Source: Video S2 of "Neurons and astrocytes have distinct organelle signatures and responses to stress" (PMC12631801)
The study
The authors label six organelles at once in live primary rat cortical neurons (from embryonic day 18) and astrocytes (from postnatal day 1-2), grown as separate cultures, and use multispectral confocal microscopy to compare organelle shape, position, movement and proximity.

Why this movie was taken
It follows two of the six organelles, peroxisomes (mOrange2-SKL) and mitochondria (Mito-GFP), over time. The file has no colour key; from their appearance, green is probably mitochondria and magenta peroxisomes. Two panels without cell labels: left is probably a neuron, right probably an astrocyte, following the paper's usual order. The cells are probably untreated or vehicle controls. Each panel is a single confocal plane, spectrally unmixed and deconvolved, taken every 5 s for about 5 min (60 time points) at 37 °C. The printed clock runs from 0:00 to 4:55. Scale bar bottom left, apparently 5 µm.

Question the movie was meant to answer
How do peroxisomes and mitochondria behave relative to each other over time in each cell type?

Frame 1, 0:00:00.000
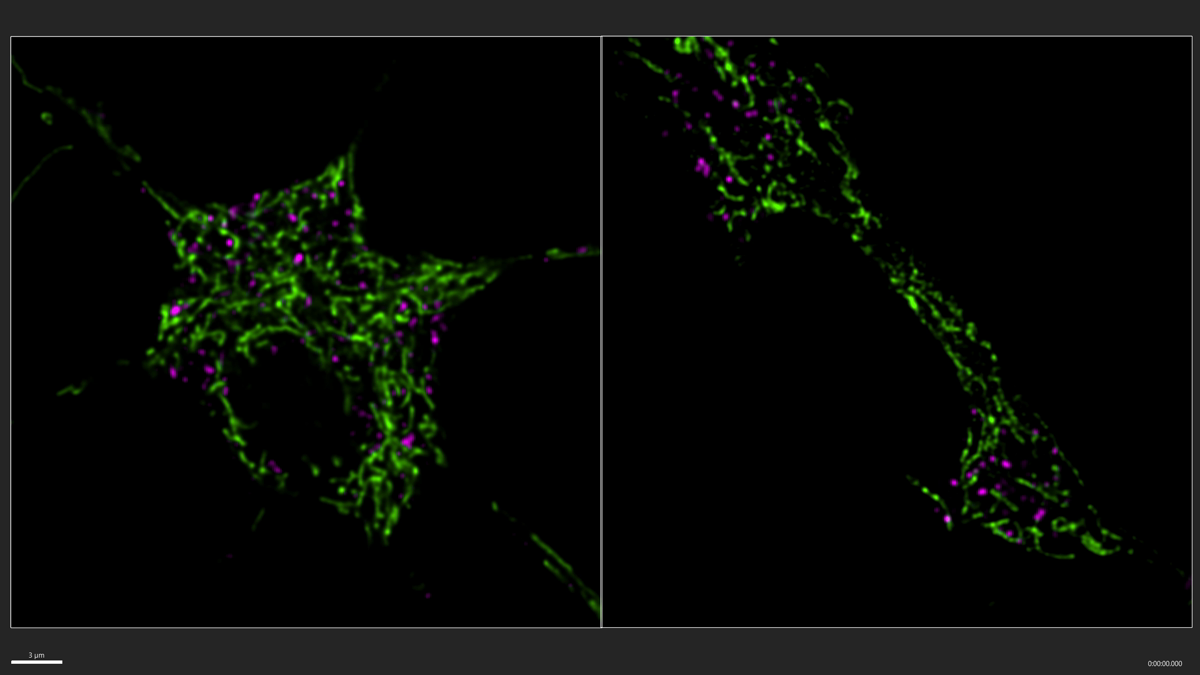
Mitochondria and peroxisomes divide up metabolic work in these cells: in mammals, peroxisomes shorten very-long-chain fatty acids and mitochondria finish oxidising the products, and both handle reactive oxygen species. Both travel on microtubules and divide using shared machinery such as Drp1, and membrane tethers can hold them close together. Here Mito-GFP marks mitochondria, and mOrange2-SKL marks peroxisomes, which import proteins carrying the SKL signal. The movie asks whether the two meet briefly, stay together or move independently.

In the probable neuron, mitochondria form a dense tubular meshwork through the soma, skirt the unlabelled nucleus and line up along the processes, probably following microtubule tracks. Peroxisomes are discrete puncta scattered through this mesh, with a few also in a process. In the probable astrocyte, mitochondria include short rods and fragments. They run lengthwise through a narrow bridge between two broader regions, while peroxisomes sit mostly in those broader regions and are nearly absent from the bridge.

Some peroxisomes touch or overlap mitochondria and others stand apart. In cytoplasm this crowded, and at this resolution, overlap alone cannot show tethering; lasting pairing or shared movement would be stronger evidence. Tubules leaving the focal plane may also look fragmented.

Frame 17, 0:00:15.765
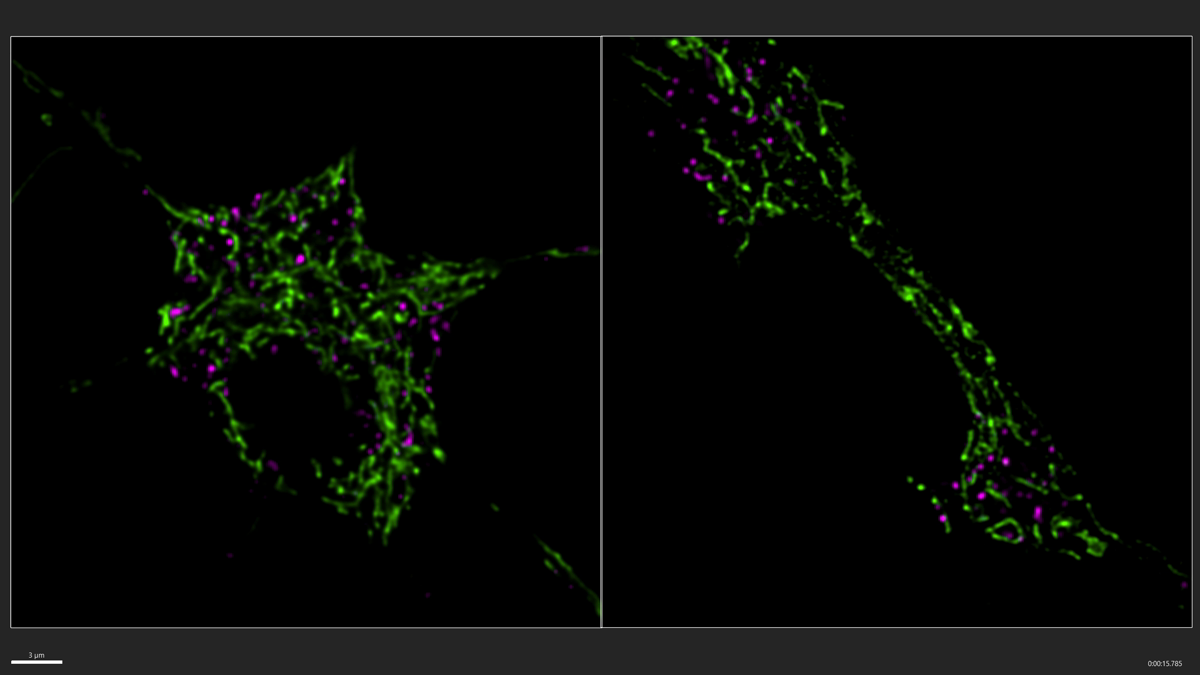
The probable neuron holds most of its peroxisomes nearly in place while its mitochondria shift and bend around them. The brightest puncta in the soma, at its edge and beside the nucleus, keep their positions over these 16 s, as expected if crowding or tethering limits them to short-range jiggling. Staying beside a mitochondrion this briefly is not yet evidence of a tether. Mitochondria fading in several neurites together probably reflect a small focus change.

The probable astrocyte rearranges more. Its mitochondria bend and reposition in both broad regions: one now extends out from the upper region's lower margin, and near the lower edge another closes by about 0:05 into a ring around a peroxisome, which it still surrounds at 0:15. Wrapping, tethering or plain crowding could put a peroxisome inside a ring this briefly. A peroxisome cluster at the upper region's margin loosens into separate puncta, so at least some of that grouping was temporary. At the small side projection, a mitochondrial rod now appears as separate spots; fission, beading or loss of focus could explain this. The peroxisome that overlapped its base remains nearby.

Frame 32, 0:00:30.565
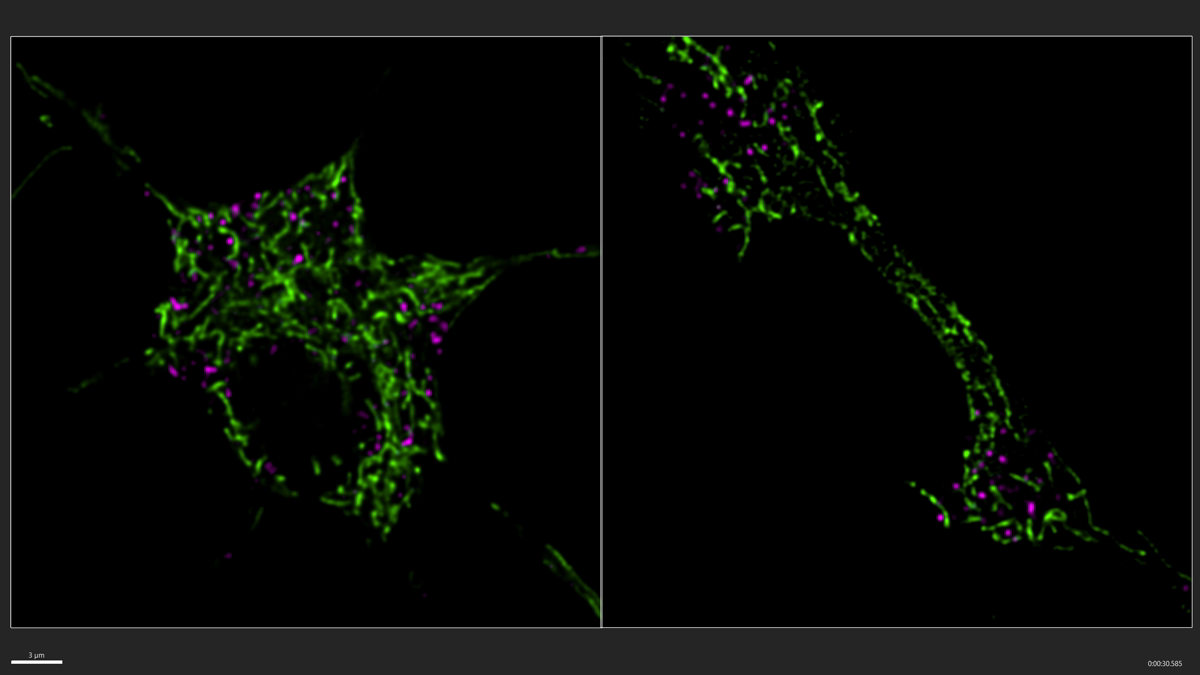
The probable astrocyte keeps remodelling its mitochondria faster than the probable neuron does. In its lower region, the ring around the peroxisome opens at about 0:25 but its arcs still surround that peroxisome at 0:30, so the pairing outlasts the ring's closed shape. Nearer the tapering lower end, a separate mitochondrial loop unfolds within about 10 s into a strand leading toward the process. At the side projection, the separate mitochondrial spots read again as a nearly continuous curved rod. That makes lasting fission less likely than beading or a brief loss of focus, although refusion remains possible. The peroxisome at its base stays beside it throughout, now for about 30 s, which makes this pair a good candidate for tethering but does not prove it. In the upper region, mitochondria and peroxisomes have together slid roughly 0.6 µm toward the cell's concave side since the start, so part of their movement belongs to the region rather than to single organelles. The bridge still contains almost none of the peroxisomes.

In the probable neuron, the brightest peroxisomes still hold their places while mitochondria rearrange beside them, especially along the lower nuclear margin. These peroxisomes are therefore not simply carried along by moving mitochondria; they may be confined by cytoskeleton or ER. Neurite mitochondria brighten again, supporting the earlier focus explanation.

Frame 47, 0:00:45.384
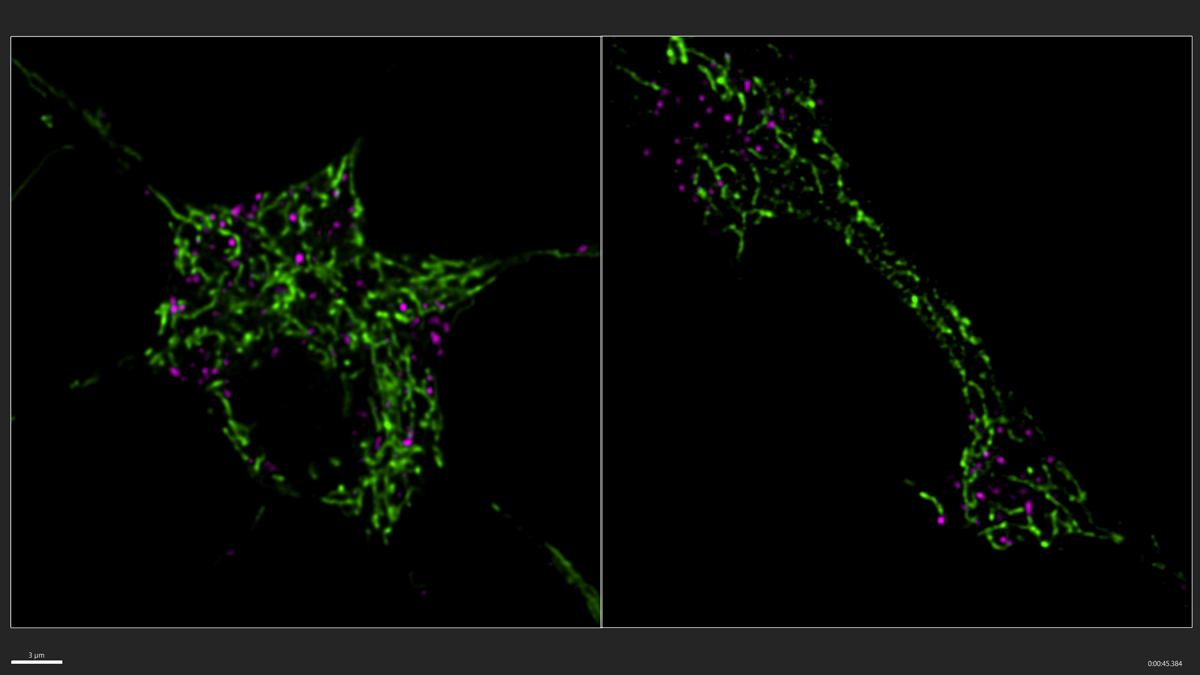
The probable astrocyte keeps reshaping its mitochondria while nearby peroxisomes shift little. Along the upper region's outer edge, a mitochondrial rod that was still continuous about 5 s into this interval becomes a row of separate swellings. These remain separate 5 s later, so fission is possible, but beading or tilting out of the plane would look the same. Interior tubules there now read as longer. In the lower region, the mitochondrial ring closes again around the same peroxisome by about 0:35 and is partly open at 0:45, with the peroxisome still inside after about 40 s. Repeated closing around one peroxisome favours more than a chance overlap, although shared crowding remains possible.

At the side projection, the rod shortens and shifts until its inner end meets the same peroxisome. Contact lasting about 45 s through this reshaping strengthens the case for tethering, although confinement in this narrow space could also hold them together.

In the probable neuron, the brightest upper-soma peroxisomes still hold position. A group beside the nucleus dims, more likely through a change of focus than long-range transport, because no puncta are seen travelling away.

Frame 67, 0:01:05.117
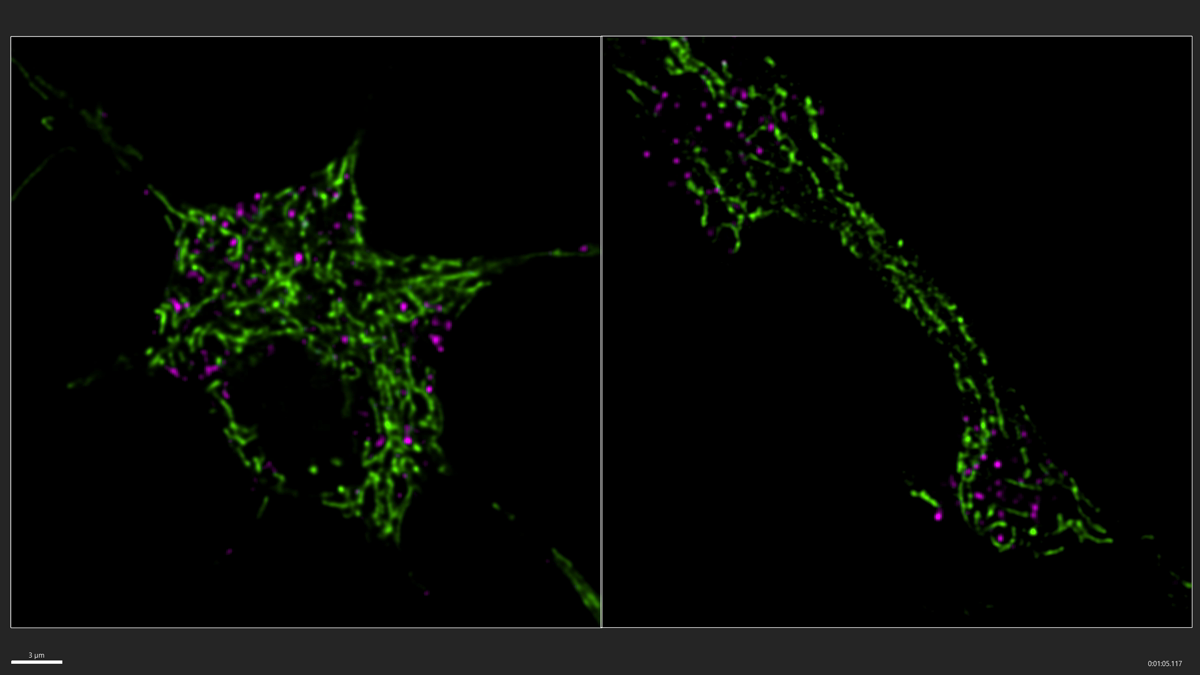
The probable astrocyte's mitochondria keep bending, and at several sites they do so around peroxisomes that hardly move. Near the lower margin, the mitochondrion that has encircled a peroxisome since about 0:05 breaks open and largely closes round it again by 1:05. A minute of enclosure through this reshaping makes this pair the stronger candidate for tethering, though crowding could also hold it. At the upper region's lower margin, the protruding mitochondrion stays fairly straight at first, then curls into a hook, with a faint peroxisome at its tip since early in the interval.

At the side projection, the rod kinks and its inner end begins to leave its partner. From about 0:55 a gap opens to the peroxisome's bright body, reaching roughly 0.6 µm by 1:00–1:05. Faint peroxisomal signal spans the gap, either a thin extension of the peroxisome or a small neighbour, so the two may still touch.

Along the upper region's outer edge, the separate swellings again read as longer rods, which favours beading or tilt over lasting fission, although refusion is possible. The bridge remains almost free of peroxisomes.

In the probable neuron, the brightest upper-soma peroxisomes still hold position. Beside the lower nuclear margin, a short elongated mitochondrion becomes a round profile by about 1:00, from rounding up or a tubule turning end-on.

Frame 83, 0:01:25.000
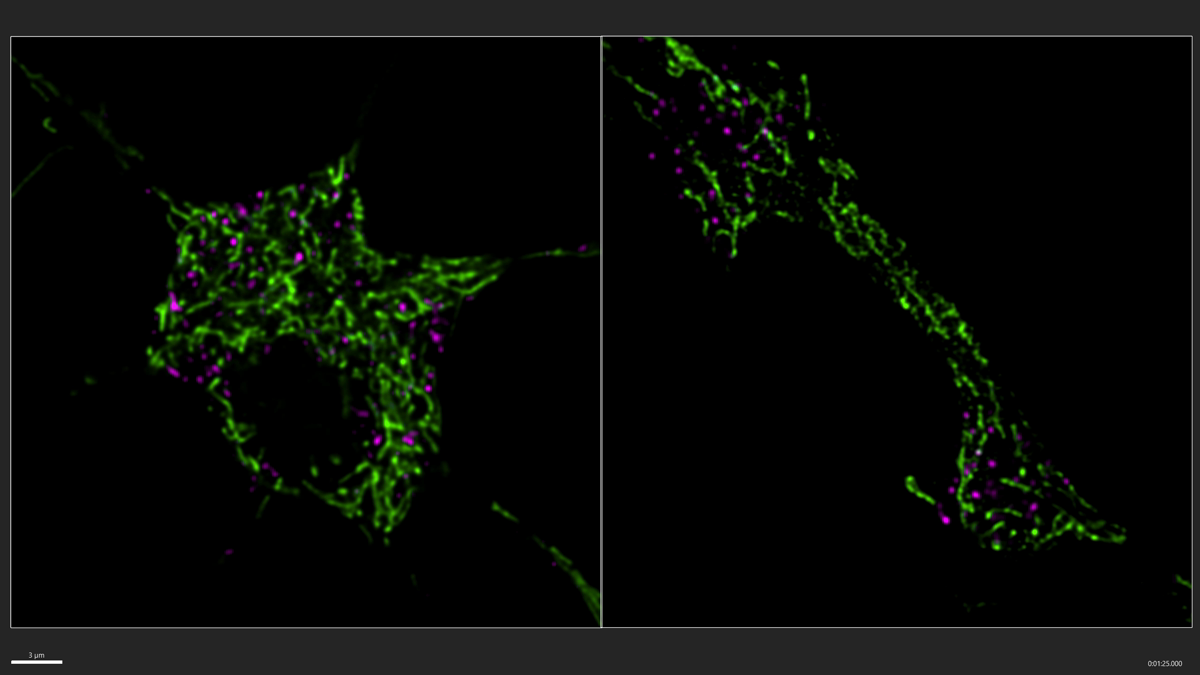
The probable astrocyte rearranges mitochondria where its upper region narrows into the bridge. A nearly continuous line along the outer edge separates into an upper rod and a folded group at the neck, while straight tracks just below become looped. The upper region has by now slid about 1.4 µm toward the concave side, bringing the two broad regions roughly half a micrometre closer. Slack or buckling of the bridge mitochondria is therefore plausible, though tilt or fission could also make the gap. The bridge still holds almost no peroxisomes.

At the side projection, the rod and its peroxisome draw further apart, to about 1.2 µm, with only faint peroxisomal signal between them. This weakens the case for a tight tether and favours confinement or a releasable contact. Near the lower margin, the ring still surrounds its peroxisome at 1:15, but by 1:25 only the upper arc remains and the dimmed peroxisome lies against a round mitochondrial spot. That enclosure has lasted at least 70 s. The hook at the upper region's margin straightens, with a faint peroxisome still near its tip.

In the probable neuron, the brightest upper-soma peroxisomes hold position. The round mitochondrial profile beside the lower nuclear margin persists while a thin mitochondrion lengthens along that margin.

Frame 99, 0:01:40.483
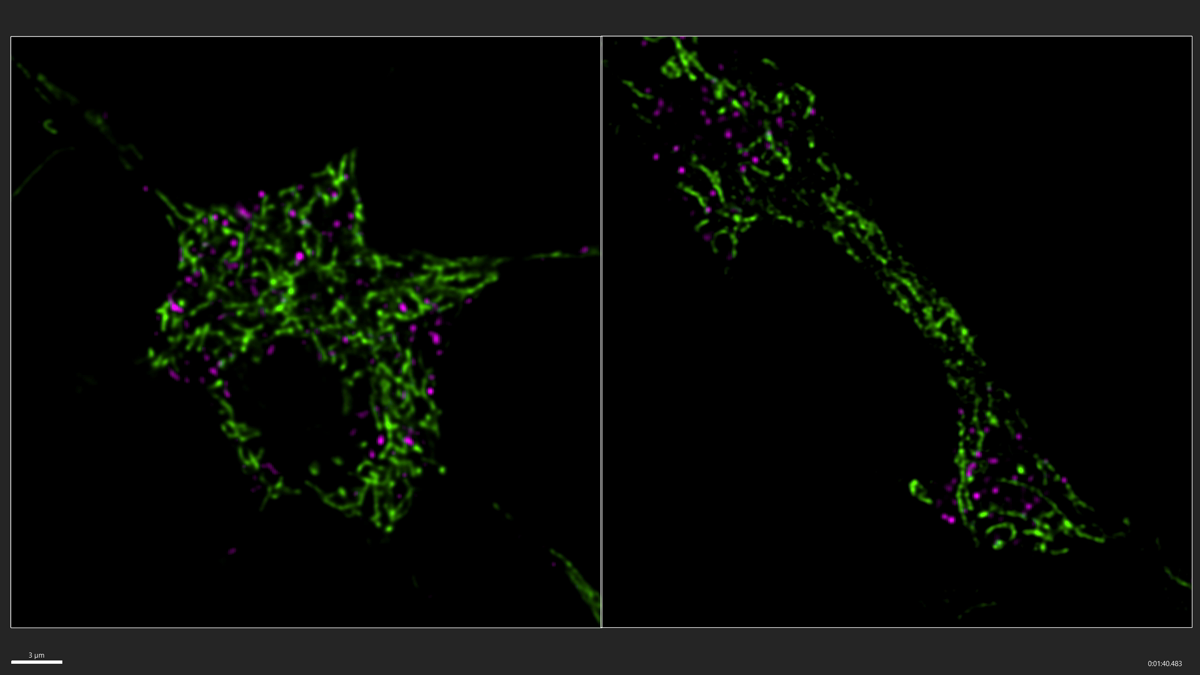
The probable astrocyte partly reverses its recent mitochondrial rearrangement. By about 10 s into the interval, the folded group at the neck has opened out and lengthwise mitochondria again span most of the gap into the bridge. This favours slack, buckling or tilt over lasting fission there, although refusion remains possible. Just above, the outer rod curls into a hook, and its tip meets a peroxisome at the cell's outer edge by 1:40, so bending can bring new partners together. At the side projection, the mitochondrion contracts into a compact, possibly looped form, while its former peroxisome partner shifts only slightly. They stay about 1.5 µm apart, which further weakens the case for a stable tether. The bridge remains nearly free of peroxisomes.

In the probable neuron, the brightest peroxisomes hold position while the surrounding mitochondrial mesh changes, so confinement still fits. One round mitochondrial profile beside the lower nuclear margin dims at 1:30 and is clear again by 1:35, consistent with tilt or focus. In the lower neurite, the mitochondrion nearest the soma shrinks to faint spots within about 10 s; with no visible track, defocus or transport are both possible.

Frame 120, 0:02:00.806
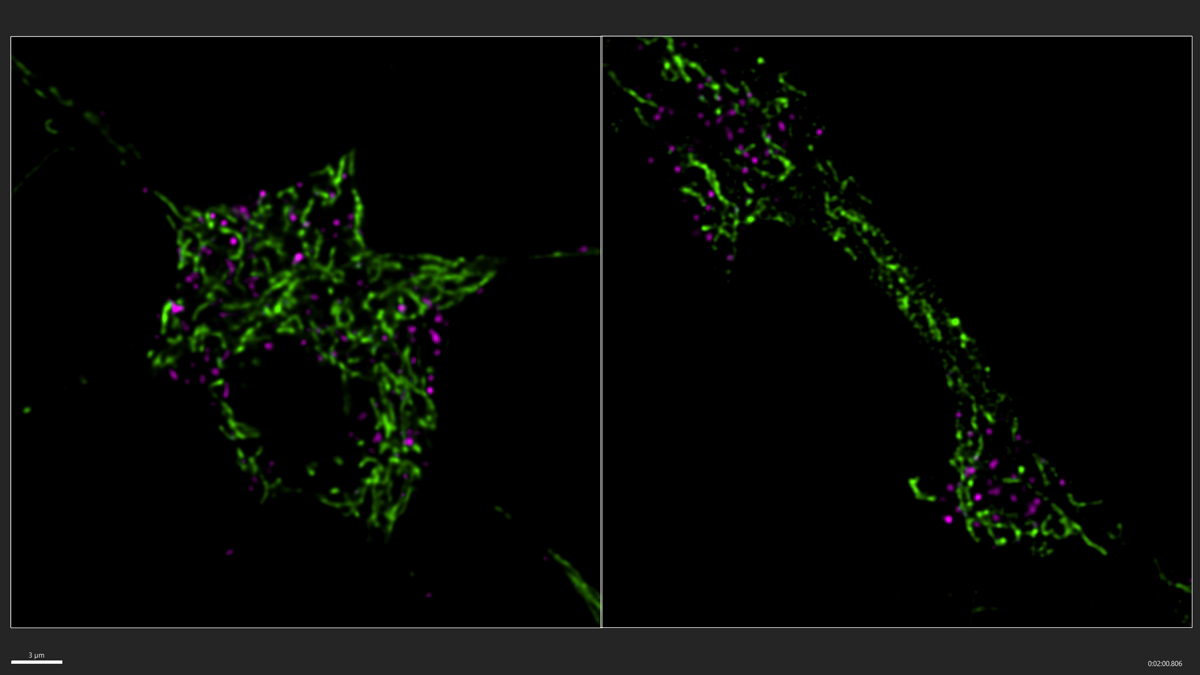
One peroxisome in the probable astrocyte now makes a fast, directed move. It rests against the hooked mitochondrion's tip at the upper region's outer edge until 1:45, then lies about 2 µm along the margin toward the bridge at 1:50 and about 1 µm back at 1:55. Its brightness and isolation suggest it is the same peroxisome. The first step, about 0.4 µm/s, is in the range taken elsewhere as microtubule-driven (PMC5888202). The mitochondrion stays behind, so the contact releases as the peroxisome leaves.

Elsewhere, peroxisomes stay local. The mitochondrion protruding from the upper region reaches the peroxisome at its tip, then appears shorter while the peroxisome stays behind, which argues against a rigid tether. At the side projection, the compact mitochondrion opens into a bent rod, still apart from its former partner. A mitochondrion in the bridge becomes a bright swelling late in the interval, from rounding, clustering or tilt.

Near the neuron, a mitochondrion enters from outside the field, left of the soma, by about 1:50 and advances under 1 µm by 2:00. Slow microtubule transport fits, although its process is otherwise unlabelled and could be drifting. Inside the soma, most bright peroxisomes hold position, but one beside the nucleus dims by about 1:50 without a visible track, so focus is a likely cause.

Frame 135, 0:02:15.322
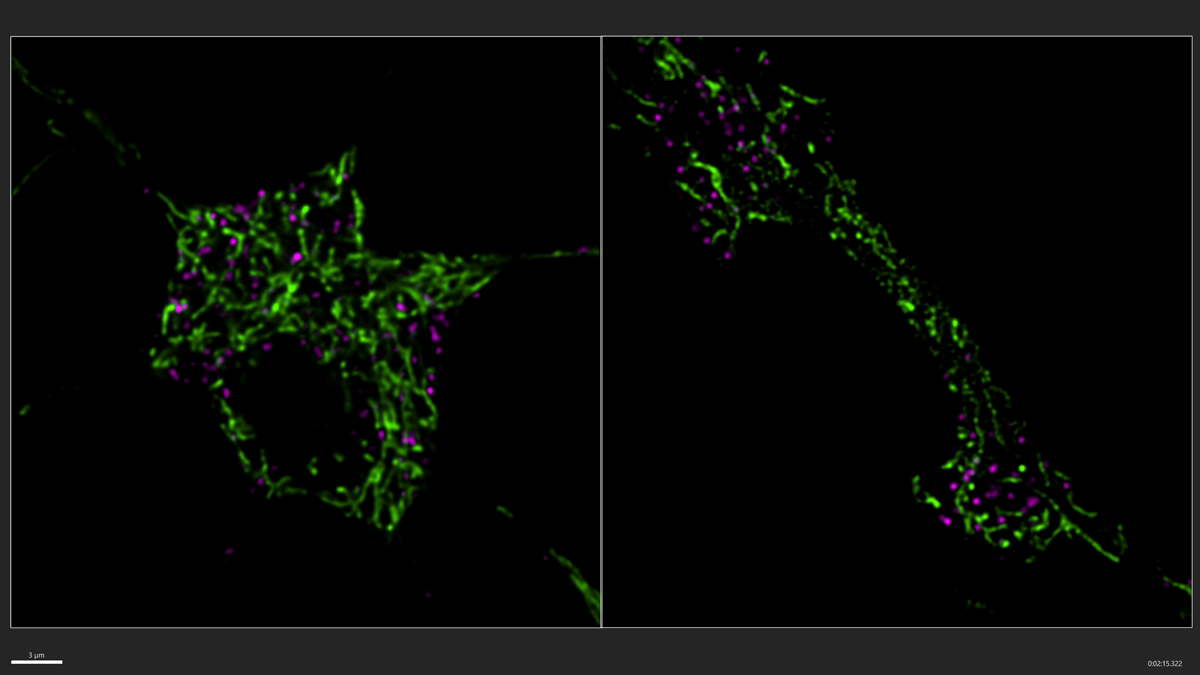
Mitochondria in the probable astrocyte return toward two former peroxisome partners, so these contacts look more like repeated encounters than fixed attachments. At the side projection, the mitochondrion curls, then stretches inward until its inner end lies about 0.9 µm from the peroxisome it left, without renewed contact. At the upper region's lower margin, the protruding mitochondrion lengthens again to its peroxisome, which has hardly moved. Confinement of both organelles in narrow spaces, or releasable tethers, could bring them back together.

Beyond the lower region, another mitochondrion straightens and extends along the process, its tip advancing nearly 1 µm in this interval, probably pulled by motors along microtubules. The bright bridge swelling elongates by 2:05 and becomes a beaded row by 2:15, favouring clustering or tilt over lasting rounding. Faint peroxisomes now lie at the bridge's lower end, with no clear track. The peroxisome that ran along the outer margin drifts only a little further.

Near the neuron, the inward-moving mitochondrion stops and slips slightly outward, looking longer and fainter. Transport often pauses or reverses, but process drift would also fit. At the soma's left edge, one bright peroxisome patch becomes smaller puncta beside the same mitochondrion, while the brightest upper-soma peroxisomes stay put.

